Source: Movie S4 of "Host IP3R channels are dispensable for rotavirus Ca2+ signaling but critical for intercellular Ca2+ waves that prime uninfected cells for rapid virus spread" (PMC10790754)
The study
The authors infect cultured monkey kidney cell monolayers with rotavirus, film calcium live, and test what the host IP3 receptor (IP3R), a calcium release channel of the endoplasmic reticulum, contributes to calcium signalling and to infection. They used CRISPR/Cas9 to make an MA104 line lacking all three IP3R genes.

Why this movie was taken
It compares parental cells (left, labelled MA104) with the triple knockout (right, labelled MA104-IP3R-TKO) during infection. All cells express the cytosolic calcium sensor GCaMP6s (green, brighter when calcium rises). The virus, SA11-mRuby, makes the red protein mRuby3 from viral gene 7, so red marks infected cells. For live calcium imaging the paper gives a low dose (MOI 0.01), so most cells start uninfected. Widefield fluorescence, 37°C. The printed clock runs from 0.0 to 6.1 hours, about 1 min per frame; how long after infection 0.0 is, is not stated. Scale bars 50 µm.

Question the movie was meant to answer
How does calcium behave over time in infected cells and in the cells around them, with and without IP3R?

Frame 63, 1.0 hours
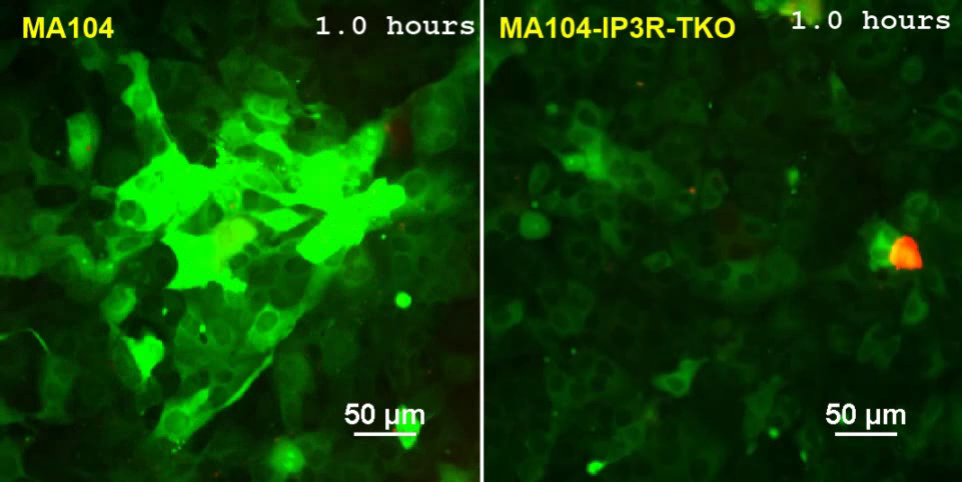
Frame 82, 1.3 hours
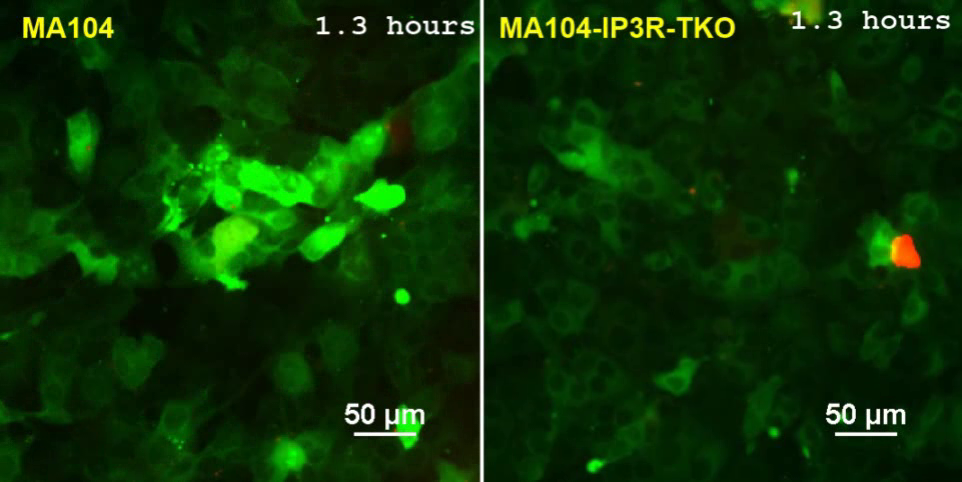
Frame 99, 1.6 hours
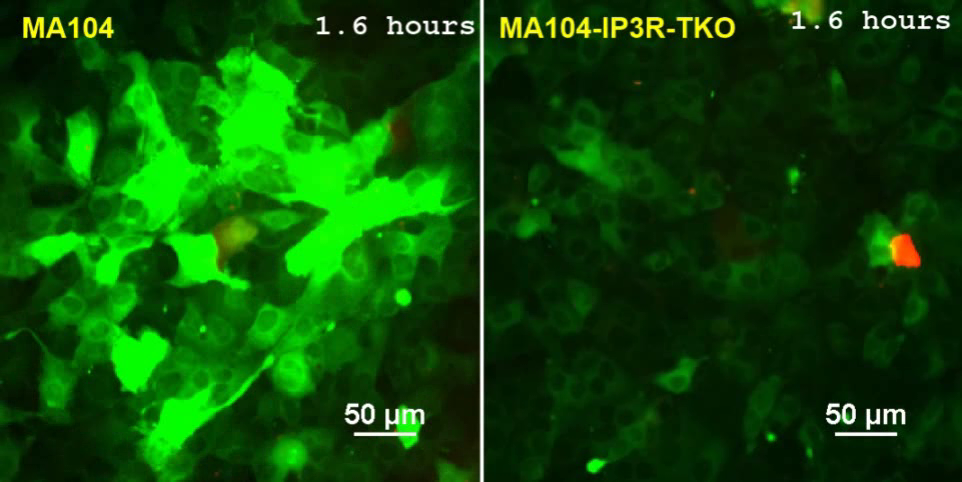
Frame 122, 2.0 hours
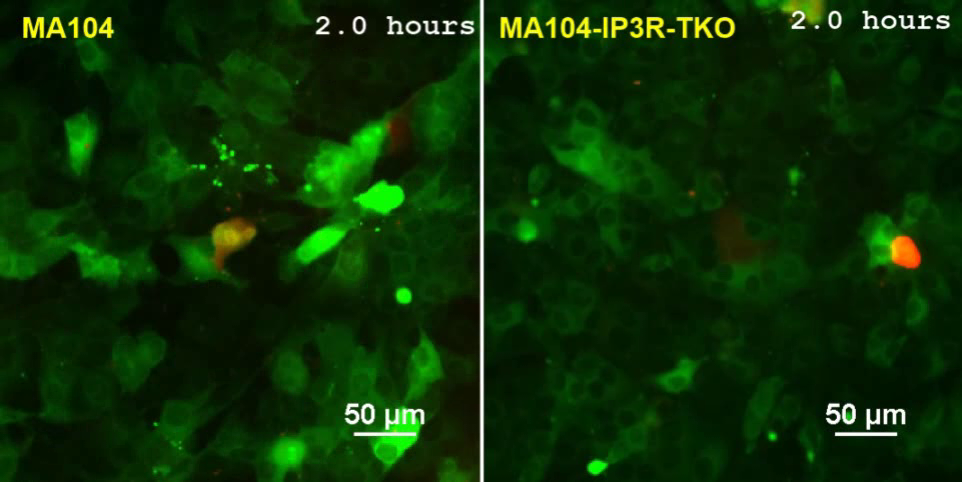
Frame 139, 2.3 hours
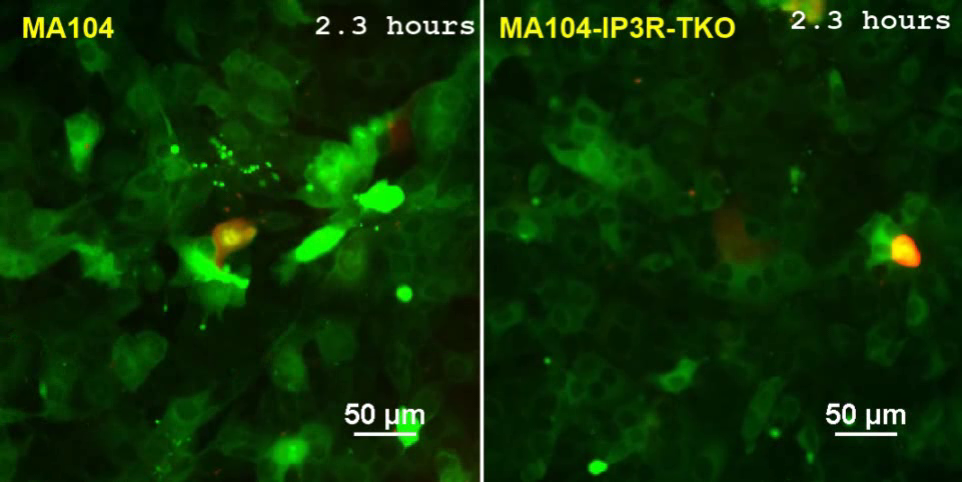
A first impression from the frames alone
Broad waves often follow a small burst by one to two minutes, as if the first primes the second. The notes record a small or local event just before a wider one many times. At 1.7 h a wave of about 130 µm is followed two minutes later by one of about 190 µm. At 2.3 h the touching neighbour flares, then a wave reaches about 145 µm. Near 2.4 and 3.1 h the infected cell rises alone before a broad wave. Near 4.3 h a few adjacent cells brighten before a wave that fills much of the field (frames 262 and 263). At 4.8 h the touching neighbour flares alone, then about 185 µm responds. The pairs at 5.2 h (about 120 then 170 µm) and 5.8 h (115 then 200 µm) fit too. Refractory neighbours should make the second wave smaller. Growth instead could mean residual extracellular ADP, residual IP3 that sensitises IP3R, or facilitated release. It could also help explain why reach follows the infected cell's calcium only loosely. There are counterexamples: local bursts at 4.1 and 6.0 h led to nothing, and the wave near 4.3 h was followed by a weaker response. Some pairs may be one growing wave sampled twice.

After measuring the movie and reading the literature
Small calcium bursts: no sign they prime waves
Around four rotavirus-infected cells in two movies, calcium waves two to three minutes apart were more often small-then-large than the reverse (42 of 67 pairs), but a wave closely following a small burst was large in 18 of 34 cases against 27 of 53 after a longer gap, so these movies give no sign that the first burst primes the second.

Rotavirus-infected cells release ADP in pulses, and neighbours answer through P2Y1 and IP3R with calcium waves. The first reader proposed that a small burst often primes a broader wave one to two minutes later. The two experiments that would settle this, filming at 1–2 s per frame and paired ADP puffs, cannot be run here, and the nearest test available came out against priming: across four sources in two movies, the next wave was large in 18 of 34 cases after a close small event and in 27 of 53 after a more distant one (p=1.0). With these numbers a moderate effect could still be missed.

The pairs exist. At 103→105, 105→107/108, 289→291, 312→314 and 348→350 a smaller response is followed by a larger one with a dark frame between. Others (139→140, 189→190, 262→263) occupy adjacent frames and could be one wave sampled twice. Descending pairs also occur: 63→65, 232→235, 263→266, 335→339.

In this movie alone order is not clearly different from chance: 9 ascending against 4 descending at gaps up to three frames (p=0.11). The most favourable cut, two frames, gives 8 against 2 (p=0.047). Separate small events flank large waves equally, six of 25 on each side.

Adding three Movie S1 sources gives 42 of 67 ascending pairs at 2–3 frames (p=0.012) and 23 of 55 at 4–6 frames. A simulation with real wave tails expects about 44%, so masking of small followers does not explain the bias. Thresholds and windows were uncorrected. A weak short-range ordering may therefore be real.

Second members of close pairs were slightly but not significantly larger than other waves in all six settings (p=0.10–0.24); first members lean small. Reach in this movie does not depend on the preceding gap. It correlates with the infected cell's own rise (rho 0.40), but that signal grew in only 4 of 9 ascending pairs, which weakens a source-crescendo account too.

In ascending pairs 80–100% of the first area lit again within minutes; in descending pairs only 32–40% did. Neighbours are thus not absolutely refractory at two minutes, but partial refractoriness remains possible.

The best reading is an irregular train of pulses of varying size, coarsely sampled. Residual ADP, residual IP3 and facilitated release are untested. The source paper (Figs 1 and 3, movie legends and the passages read) shows spikes of variable height but no wave-order analysis; nor did the passages opened in related papers.

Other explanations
1. Priming of neighbours by residual ADP, residual IP3 or facilitated release, about 15%. For: pooled ascending bias at 2–3 frames, gone at 4–6; gap-2 result in S4 (8/2, p=0.047); non-significant but consistent enlargement of second members; cell signal grew in only 4 of 9 ascending pairs. Against: close small bursts have no predictive value (18/34 vs 27/53); no size–gap relation in S4. Untested: any messenger.
2. One expanding wave sampled twice: plausible for adjacent frames such as 139→140 and 262→263. Against as a general account: 105/107, 289/291, 312/314, 348/350 have a dark frame between. S4 multi-frame runs at 3k px peak first in 10 of 20, last in 9 of 20.
3. Source crescendo within bursts, as a component of the leading reading. For: first members lean small, rho 0.40. Against: 4 of 9.
4. Decaying large waves masking small followers. The simulation with measured tails gives about 44% up, so it does not create the bias, within that model.
5. Refractory neighbours. In ascending pairs 0.8–1.0 of the first lit area lit again; in descending pairs only 0.32–0.40 did (63/65, 232/235, 263/266, 335/339). Absolute refractoriness at 2 min is excluded in the ascending cases; partial refractoriness is not excluded. Large events were more, not less, often followed at 4–6 frames (34 of 57 vs 21 of 57 at 3k px, p=0.024, uncorrected).

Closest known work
Nearest: PMC10790754 (opened, source): same waves, and isolated infected-cell spikes beside waves. Left as new: only the order count (42 of 67 close pairs ascending, four sources, two movies) and the negative next-wave test.
PMC11740935 (opened by passages): ADP released in pulses; links wave frequency to calcium-signal frequency in infected cells; passages seen do not treat successive wave size.
PMC7891116 (opened by passages): commentary on Chang-Graham 2020; ADP/P2Y1 mechanism; no interval effect in the passages seen. The 2020 Science paper was not opened.
PMC6658527 (opened by passages): calcium spikes in infected cells; nothing on wave order in the passages seen.
PMC2955562 (search abstract only, not opened): repeated ATP reduced calcium responses in glioma cells, the opposite direction.

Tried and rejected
Several thresholds and gap windows, none corrected for multiple testing; size shuffles; small-before versus small-after counts; frame-level circular shift (p=0.003, set aside because it counts contiguous rising frames as precursors); peak-based events; tail-aware simulation; size against preceding and following gap (no relation in S4; one S1 source at 8k px, following gap, rho 0.35, p=0.04); hazard of a next event after small versus large (2–3 frames p=0.41 and 1.0; 4–6 frames p=0.14 and 0.024); infected-cell signal as predictor. No repeated frames (smallest frame difference 0.63). Saturation in neighbours prevents amplitude comparison, so lit area was used; the largest waves reach the field edge and are clipped. Checks ended in script errors; the array saved in a check was used.

